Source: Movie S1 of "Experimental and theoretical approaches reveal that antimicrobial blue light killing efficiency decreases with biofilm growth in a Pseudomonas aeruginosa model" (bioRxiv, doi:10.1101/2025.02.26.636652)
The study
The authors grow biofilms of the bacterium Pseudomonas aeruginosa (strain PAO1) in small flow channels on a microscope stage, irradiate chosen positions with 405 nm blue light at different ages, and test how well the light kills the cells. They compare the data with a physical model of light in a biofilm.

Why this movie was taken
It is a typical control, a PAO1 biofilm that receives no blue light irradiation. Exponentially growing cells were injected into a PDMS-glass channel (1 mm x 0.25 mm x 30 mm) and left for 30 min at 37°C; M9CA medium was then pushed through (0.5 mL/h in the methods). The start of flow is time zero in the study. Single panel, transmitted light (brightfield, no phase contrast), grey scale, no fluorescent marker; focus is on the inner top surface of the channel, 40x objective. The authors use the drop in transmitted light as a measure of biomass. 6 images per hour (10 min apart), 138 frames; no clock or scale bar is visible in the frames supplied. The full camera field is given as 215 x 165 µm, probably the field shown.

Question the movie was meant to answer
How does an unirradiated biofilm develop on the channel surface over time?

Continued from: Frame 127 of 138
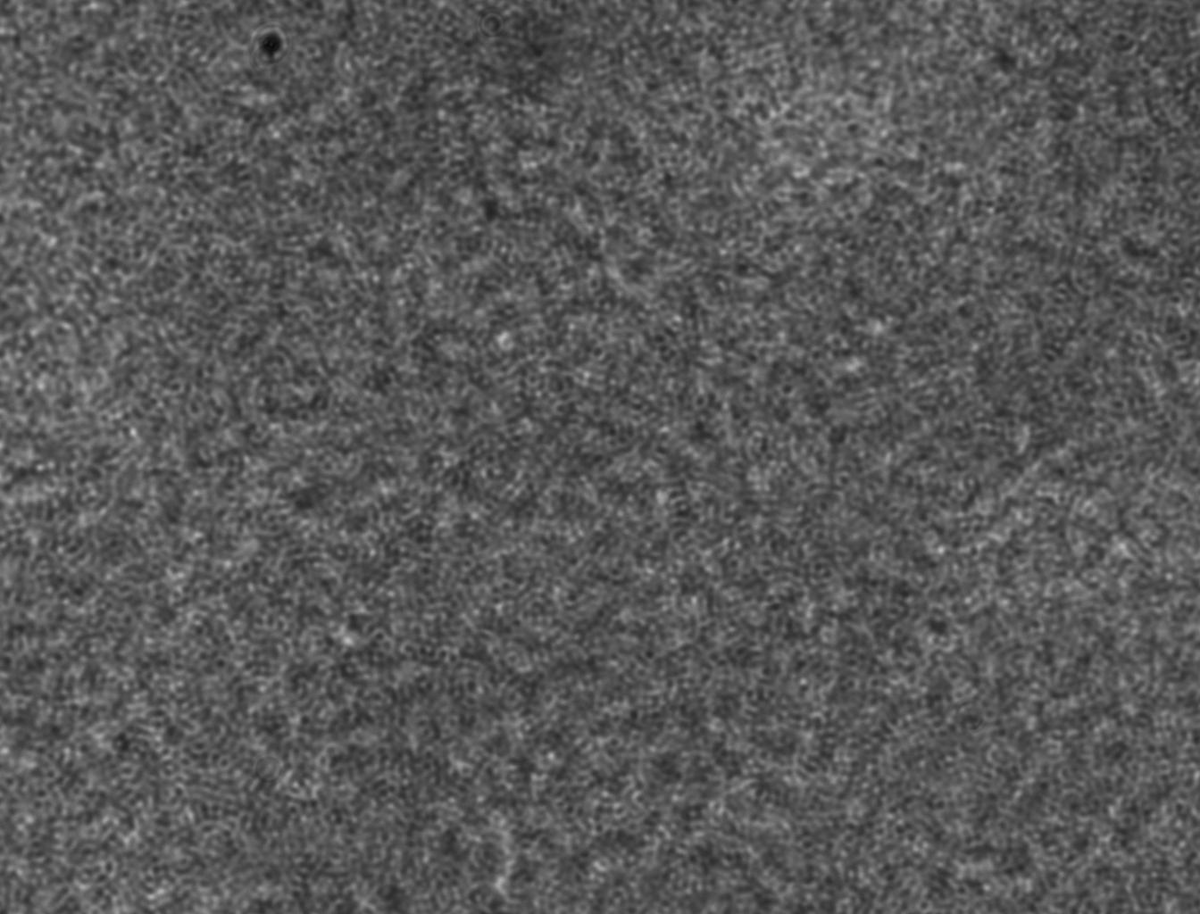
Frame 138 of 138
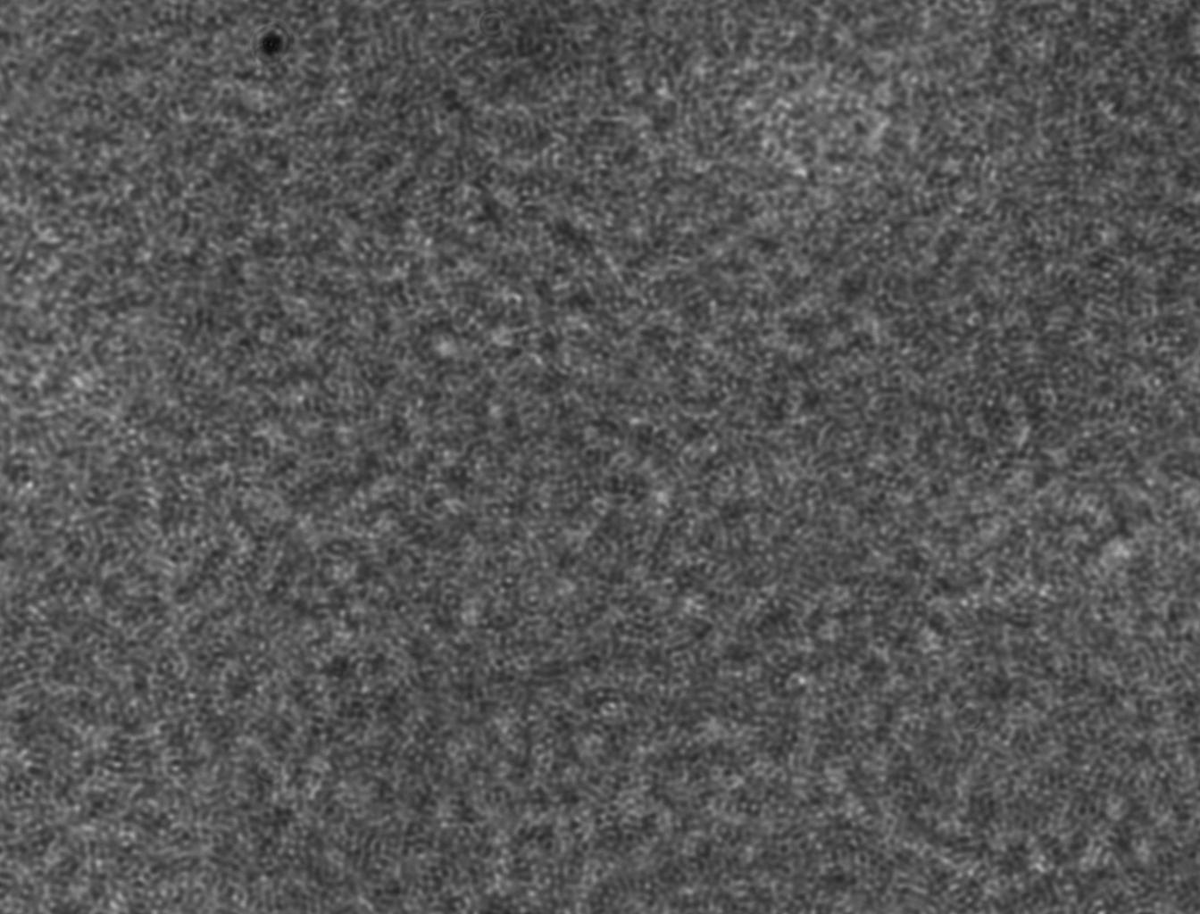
The biofilm ends the movie at about 23 h as a closed layer that is still slowly gaining biomass. Transmitted light falls nearly 3% in these last 2 h, an unchanged pace of about 1.5% per hour, and the final image is about a third darker than the first. No plateau, bare wall or large detachment is visible.

The film also stays comparatively stable inside. The curved bright line is hard to see in single images but remains in place when the interval is viewed as a whole, and the bright point at one end of the former oval persists. The oval's edge stays blurred. Slow exchange of cells around longer-lived structure would explain this, although small focus changes also alter such contrast.

Without blue light, then, this population covers the wall in about 3-4 h and puts on most of its light-absorbing or light-scattering biomass afterwards: about four fifths of the final attenuation builds up after 6 h. The paler zones, now about 40-60 µm across, show that this gain is uneven. Some of the average darkening could be lamp drift, but the local differences cannot come from uniform drift. Brightfield still cannot measure division, viability or thickness directly.

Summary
*Pseudomonas aeruginosa* rods colonise the channel wall from uneven, loose groups with bare wall between them (frame 1). From other work, flagella and pili bring cells to a surface and hold them there, and secreted matrix retains their daughters (PMC5767216). The population becomes a nearly continuous mat by about 3 h of movie time and a closed, overlapping film by about 4 h. Most early rods change place or are exchanged within 10 min, so the mat comes from multiplying, mobile cells rather than from clones growing strictly in place. The film then thickens almost linearly from about 6 to 14 h, nearly stops gaining for about 2 h, and resumes more slowly to the end. Transmitted light falls by about 8% by 6 h, 19% by 12 h and 32% by 23 h. Thickening is uneven: three paler zones appear from about 7-9 h and widen to about 40-60 µm. The grain is replaced quickly from 3 to 12 h and lasts longer after about 15 h, so the film near the wall probably becomes less mobile. No large detachment appears.

The sharpest dark speck, the central bright point and the broad dark smudges recur in the companion field and belong to the optics. Several smaller dark points were there before the film.

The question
The unirradiated biofilm develops by sparse attachment, rapid filling of the wall by mobile cells, and continued, uneven thickening without a plateau by 23 h. The movie answers the question partly. Surface coverage is clear: frames 1, 19 and 25 show scattered rods becoming a closed film. Frames 37, 73, 109 and 138 show that most of the attenuation, about four fifths, is added after 6 h, without large gaps or lasting large microcolonies. The companion field closes somewhat later but also darkens steadily, which supports continued growth; it shows no pause at 14-16 h, so that pause may be local to this field or a lamp or focus effect. Thickness, viability, division rate and matrix remain unmeasured. Transmitted light sums the whole channel depth, forward scattering makes it an imperfect measure of added layers, and two fields cannot show how typical this course is.

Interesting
1. The film thickens as a patchwork. Three paler zones darken more slowly, widen for hours and then keep their places; the companion field has paler zones elsewhere. I am fairly sure these differences are real and not fixed illumination. Weaker growth, greater loss to the flow or uneven growth on the opposite wall could cause them. Confocal stacks of both walls with live tracking of detachment would test this.

2. Cells seem mobile early and held later. Rods move or exchange within 10 min at first, and after 15 h coarse texture lasts for hours. Packing, matrix, slower growth or loss of pilus activity could explain the change. I am fairly sure of the slowing and unsure of its cause. Tracking sparse fluorescent cells, with pilus, flagellum and matrix mutants, would separate these.

3. One site is marked twice. The dark oval at 6 h and the bright-edged oval at about 18 h share place and approximate outline, inside one of the paler zones. An anchored group, a cavity or a flaw in the wall may favour local loosening there. The overlap is fairly sure, the cause is not. Matrix and DNA stains, repeated on the same wall, would test it.

